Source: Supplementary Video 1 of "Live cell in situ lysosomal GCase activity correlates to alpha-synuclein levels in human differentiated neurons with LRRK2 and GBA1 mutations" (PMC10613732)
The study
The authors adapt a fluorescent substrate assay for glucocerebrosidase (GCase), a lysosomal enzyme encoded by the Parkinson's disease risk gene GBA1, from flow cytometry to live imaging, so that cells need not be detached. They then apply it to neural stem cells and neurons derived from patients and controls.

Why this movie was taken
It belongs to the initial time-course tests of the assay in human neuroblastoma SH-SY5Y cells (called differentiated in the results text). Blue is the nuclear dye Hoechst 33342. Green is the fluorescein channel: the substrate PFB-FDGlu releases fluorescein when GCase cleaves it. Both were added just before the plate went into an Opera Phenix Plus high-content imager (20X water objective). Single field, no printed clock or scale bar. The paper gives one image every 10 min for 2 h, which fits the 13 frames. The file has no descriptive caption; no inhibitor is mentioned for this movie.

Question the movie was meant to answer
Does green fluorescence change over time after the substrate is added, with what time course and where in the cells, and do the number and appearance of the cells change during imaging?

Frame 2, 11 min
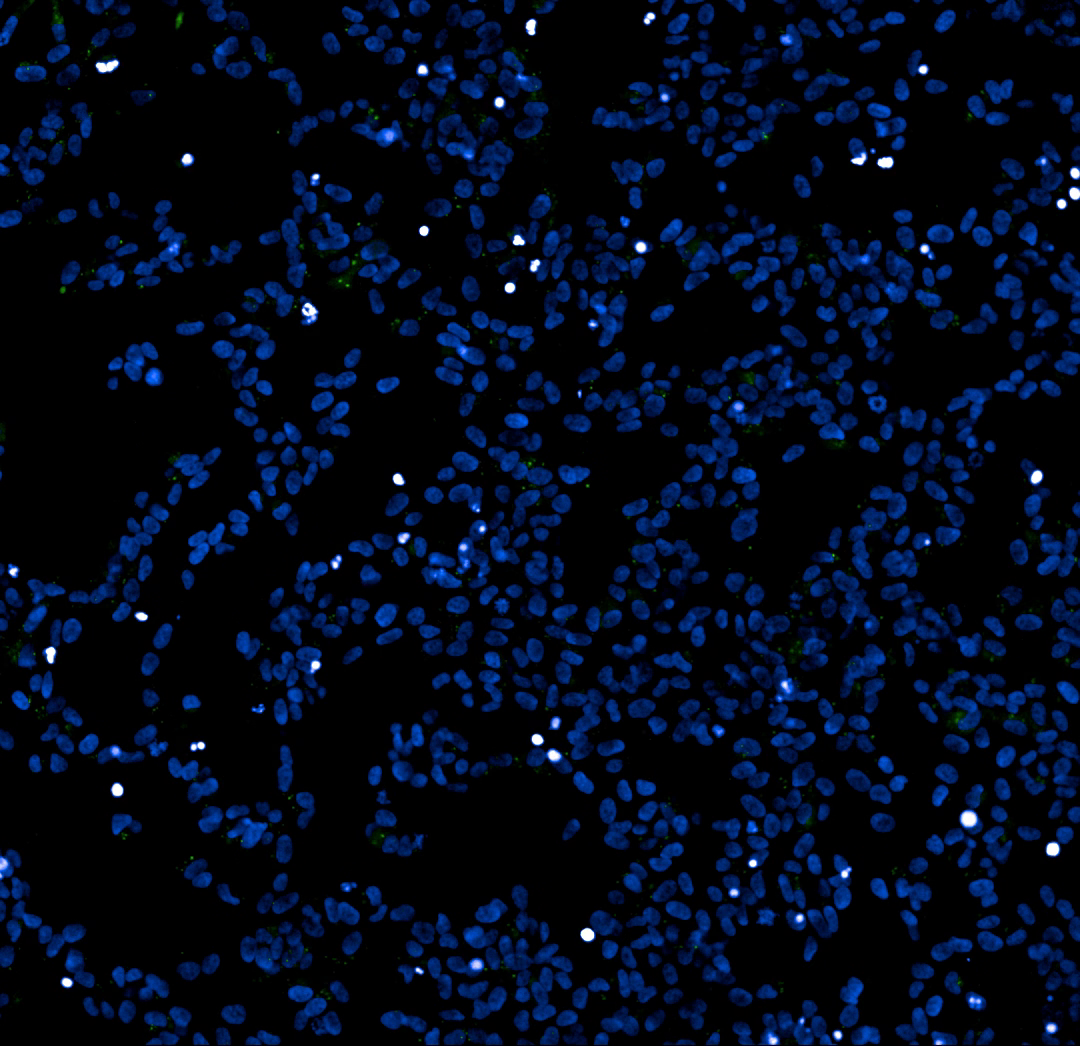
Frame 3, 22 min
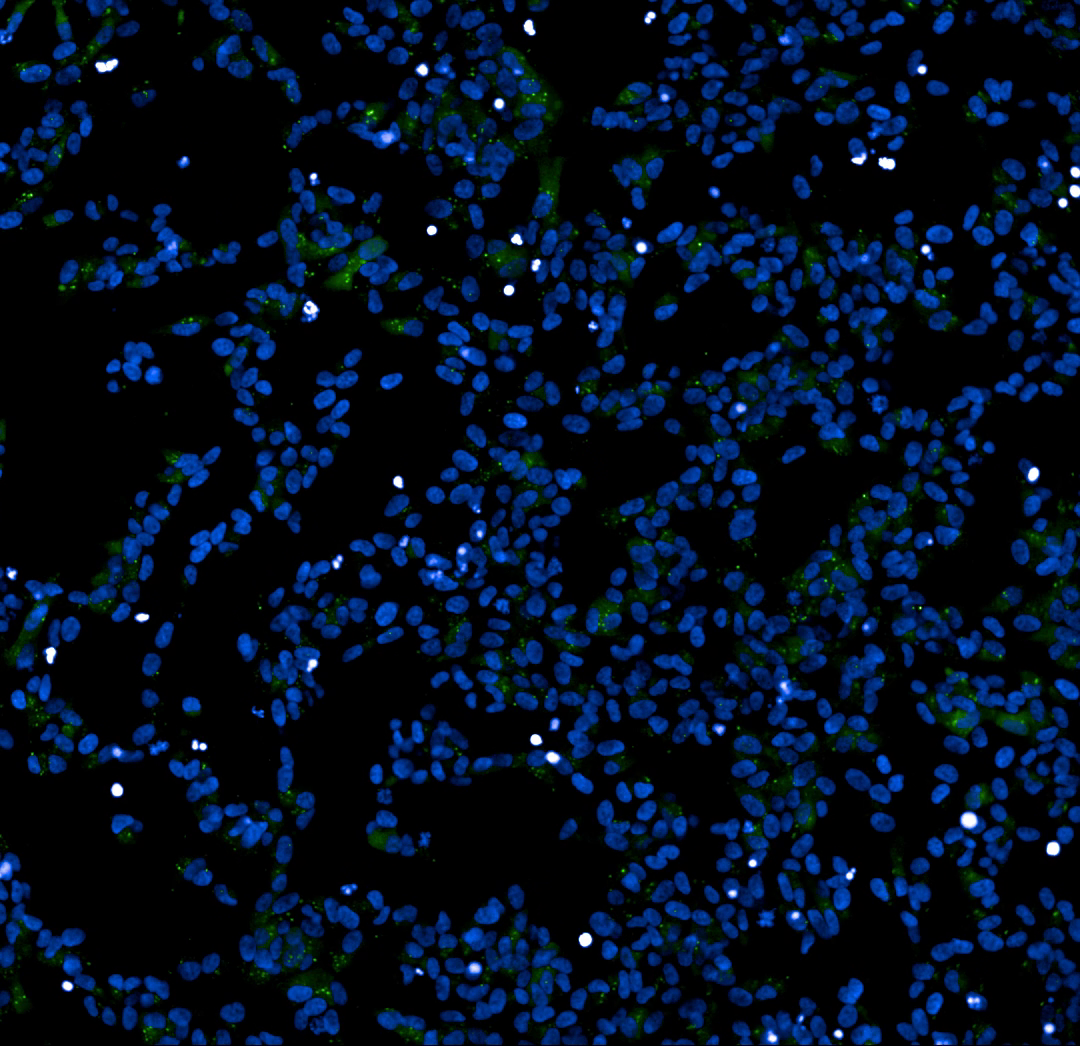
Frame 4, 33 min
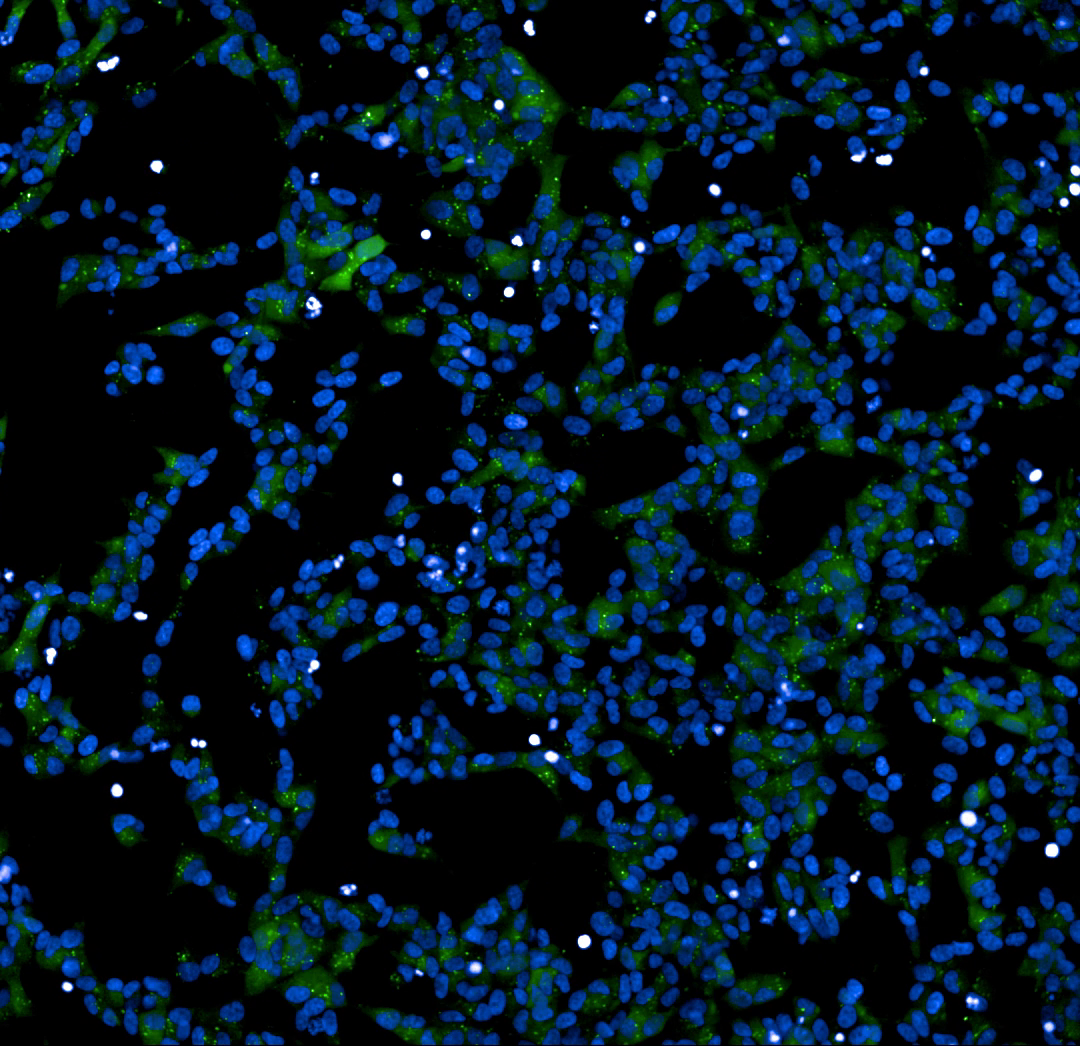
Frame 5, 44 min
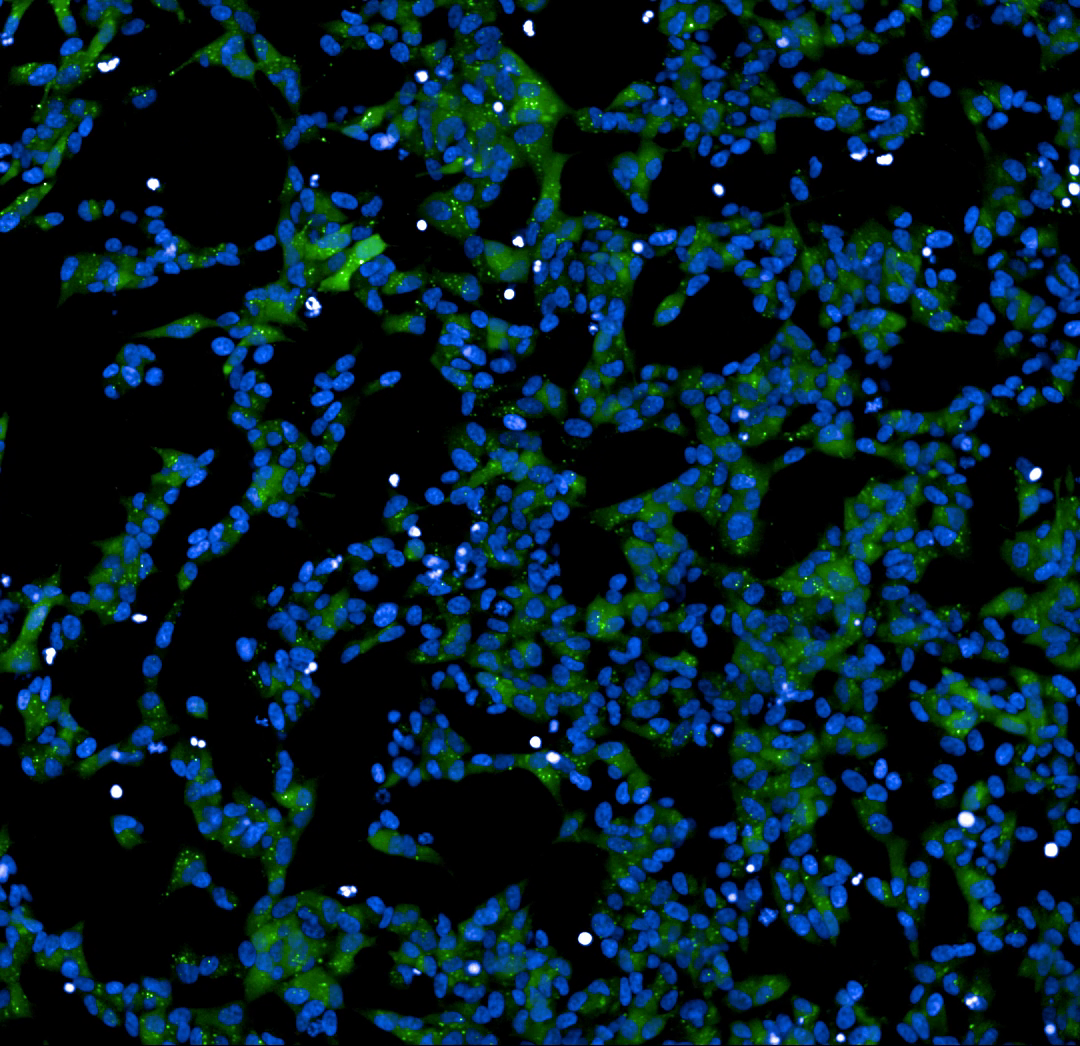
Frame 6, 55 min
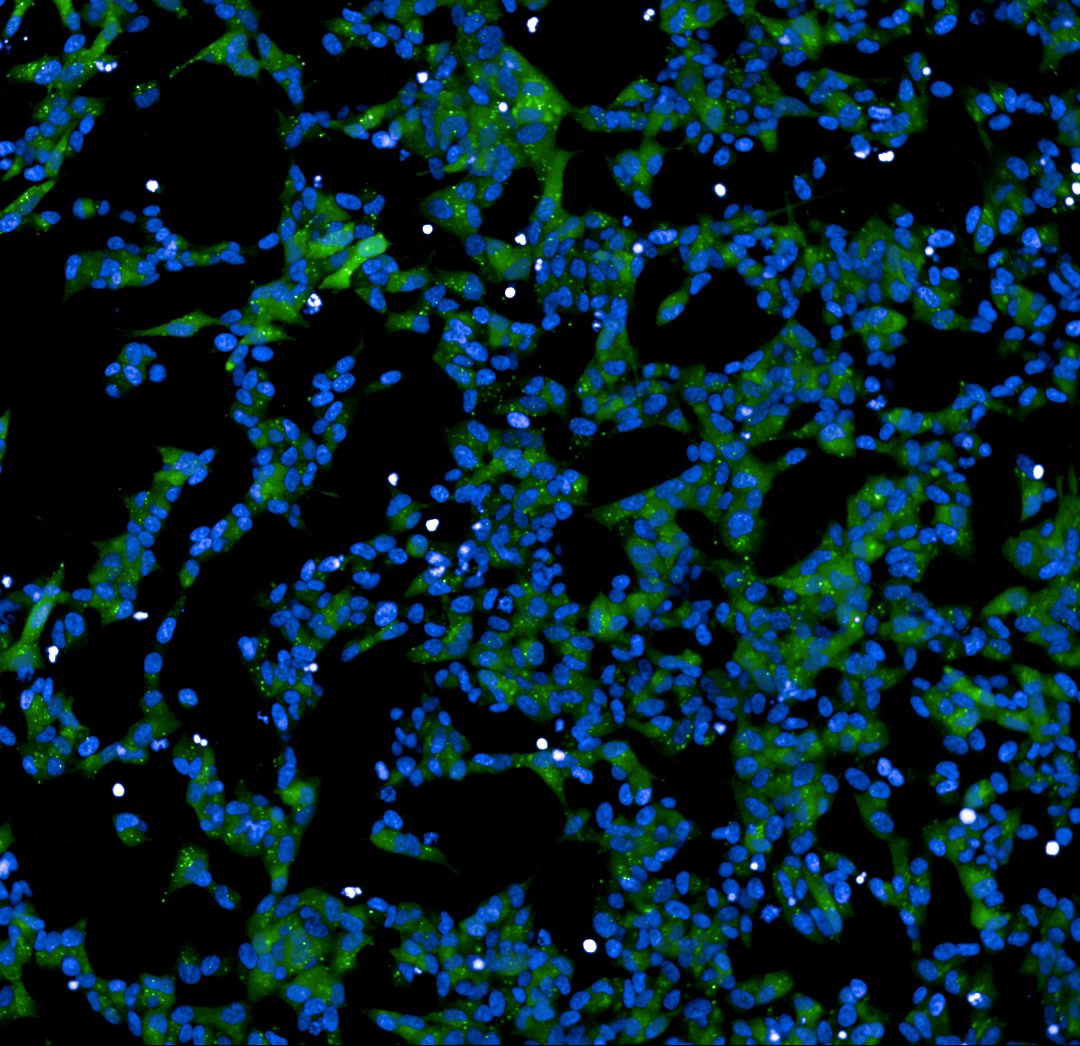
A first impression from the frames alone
Mitotic-looking nuclei remain undivided for the whole recording. At least six nuclei have spiky rosettes, rings or bars of chromatin resembling prometaphase or metaphase by 11 min. None visibly enters anaphase by the last image, and no clear division was seen among roughly 900 to 1,050 nuclei. Human mitosis normally takes less than an hour, so these figures suggest a delayed or blocked exit. Inference: bound Hoechst, repeated short-wavelength excitation, or a block that preceded imaging could be responsible. The assay itself may perturb the cell cycle without causing visible death, which a simple cell count would miss. Only six or so figures were tracked, and their mitotic identity rests on chromatin shape.

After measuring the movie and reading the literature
Some dividing cells stall midway during enzyme assay
In one nearly two-hour recording of living human neuroblastoma cells, all five of the clearest cells caught in mid-division kept their chromosomes condensed and did not split (three or four less clear ones did the same), which suggests stalled division, though its cause cannot be tested from this movie.

What cannot be tested comes first: there is no mitotic marker, no movie without dye, substrate or light, and no second field. The cause is therefore open.

What is seen is specific. A cell in prometaphase or metaphase normally separates its chromosomes within about an hour (established knowledge). In this recording of SH-SY5Y cells, all five of the very clear mitotic-looking figures, and three or four of five less clear ones, stay single and condensed for at least 100 min. None of the ten gives two lasting daughters. Three change between ring and bar, as a chromosome plate does when it turns, which argues against dead nuclei. The frames are genuine except that the last repeats the one before, and drift is small. The first reader's observation of at least six undivided figures is confirmed.

Some evidence limits this. One figure showed two plates for a single frame before appearing as one mass. Two very clear figures dim in the last frame, and two end as rounder masses, possibly dying or slipping out of mitosis. Green beside the figures was slightly low (p = 0.048).

The statement that nothing in the field divides is softer. No convincing anaphase was found, but one detector recovered only 16 of 40 and 5 of 12 synthetic ones, and for the other only 200 top candidates were viewed. My nucleus counts were unreliable, so I give no division rate.

Dye with repeated short-wavelength light is my first choice at about 40%, because illumination can prolong mitosis. Against it, the stated 20 nM dye is in a range reported harmless to proliferation, and a far-red Hoechst dye left mitotic duration unchanged. A cool plate, naturally slow or previously blocked cells, and the substrate or its solvent all remain. One blue-light study shows a single mitosis of 115 min, so a delay rather than a full block is possible.

The source paper's passages, Fig. 1 and supplement do not mention or plot mitosis. It reads an unchanged cell number and low LDH release as maintained viability; neither tests division.

This is a new instance of a known concern, live imaging disturbing mitosis, and it does not alter the enzyme result. The deciding test is brightfield or H2B imaging with and without dye and substrate at a verified 37 degrees, ending with phospho-histone H3 and tubulin staining.

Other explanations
Causes (with the 40% above, these sum to 100% given a real stall):
1. Cool or poorly buffered plate in the imager, about 25%. For: slows entry and exit, and no imaging temperature or CO2 setting was found in the Methods passages read. Against: nuclei keep moving, green rises as expected, and this instrument can be heated (general knowledge).
2. Substrate PFB-FDGlu, its product or DMSO, about 15%. For: added together with the dye; stated as 75 mM, probably a unit slip. Against: searches found no link to mitosis. Untested: no substrate-free movie.
3. Slow mitosis normal for these cells, or a block existing beforehand, about 20%. For: no untreated control, and the figures are there in frame 1. Against: ordinary-looking mitotic index. About 24 divisions would be expected under an assumed 50-h cycle and 950 cells (assumptions, not measurements). The text says 'differentiated', but the Methods passage read gives serum medium and 24 h of attachment, no retinoic acid.

Alternatives to a real stall:
4. Pyknotic or dead cells, about 8% for the set, more for E, F and J. For: late rounding of A and C, slightly low green (p = 0.048). Against: ring-to-bar change in A, B and G; local green controls were mixed.
5. Repeated frames or swapped cells, below 2%: 12 different images with continuous shape change.
6. Divisions missed through 10-min sampling or crowding: limits the field-wide statement; cannot explain A-D and G.

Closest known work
Nearest: PMC10620154 (opened at passages): strong 488 nm illumination prolongs mitosis and delays chromosome alignment in RPE1 and BJ-5ta. Same: prolonged mitosis in live imaging. Differs: fluorescent proteins, controls, other cells, known light dose. Left as new: only the occurrence of stalled figures in this Hoechst plus PFB-FDGlu assay in SH-SY5Y, with cause open.
PMC11468280 (opened at passages): Hoechst 33342 live imaging including SH-SY5Y; 57 nM inhibits proliferation (abstract), 7-28 nM recommended as harmless. Differs: proliferation, not single mitoses; argues against 20 nM dye alone.
PMC10509460 (opened at passages): SiR-Hoechst with light gives anaphase bridges, mitotic duration unchanged.
PMC5962532 (opened at passages): SiR-Hoechst gives G2 arrest, mitotic duration unchanged.
PMC8718804 (opened at passages): blue light in PC3; mitotic delay not a sensitive readout; example mitoses of 60 and 115 min, so about 100 min is not impossible for a stressed cell line.
Searches 27 and 28 (titles/abstracts only): no mitotic block with PFB-FDGlu or GCase seen.

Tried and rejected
Automatic anaphase detection: low recall (16/40, 5/12) or flooded with candidates, so weak support only. F at frame 2 as anaphase: rejected, one mass from frame 3. Close pair at (560,580) as telophase: rejected, two separate nuclei from frame 1. Nucleus counts over time: unusable. Automatic measurement of H-K: merged with neighbours. Lower green in mitotic cells: suggestive by eye, weak when measured (p = 0.048, mixed local controls), not claimed. Shrinkage as hypercondensation: areas inconsistent. Withdrawn from the first draft: ring-to-bar change in 'at least five' figures; it is clear in three.

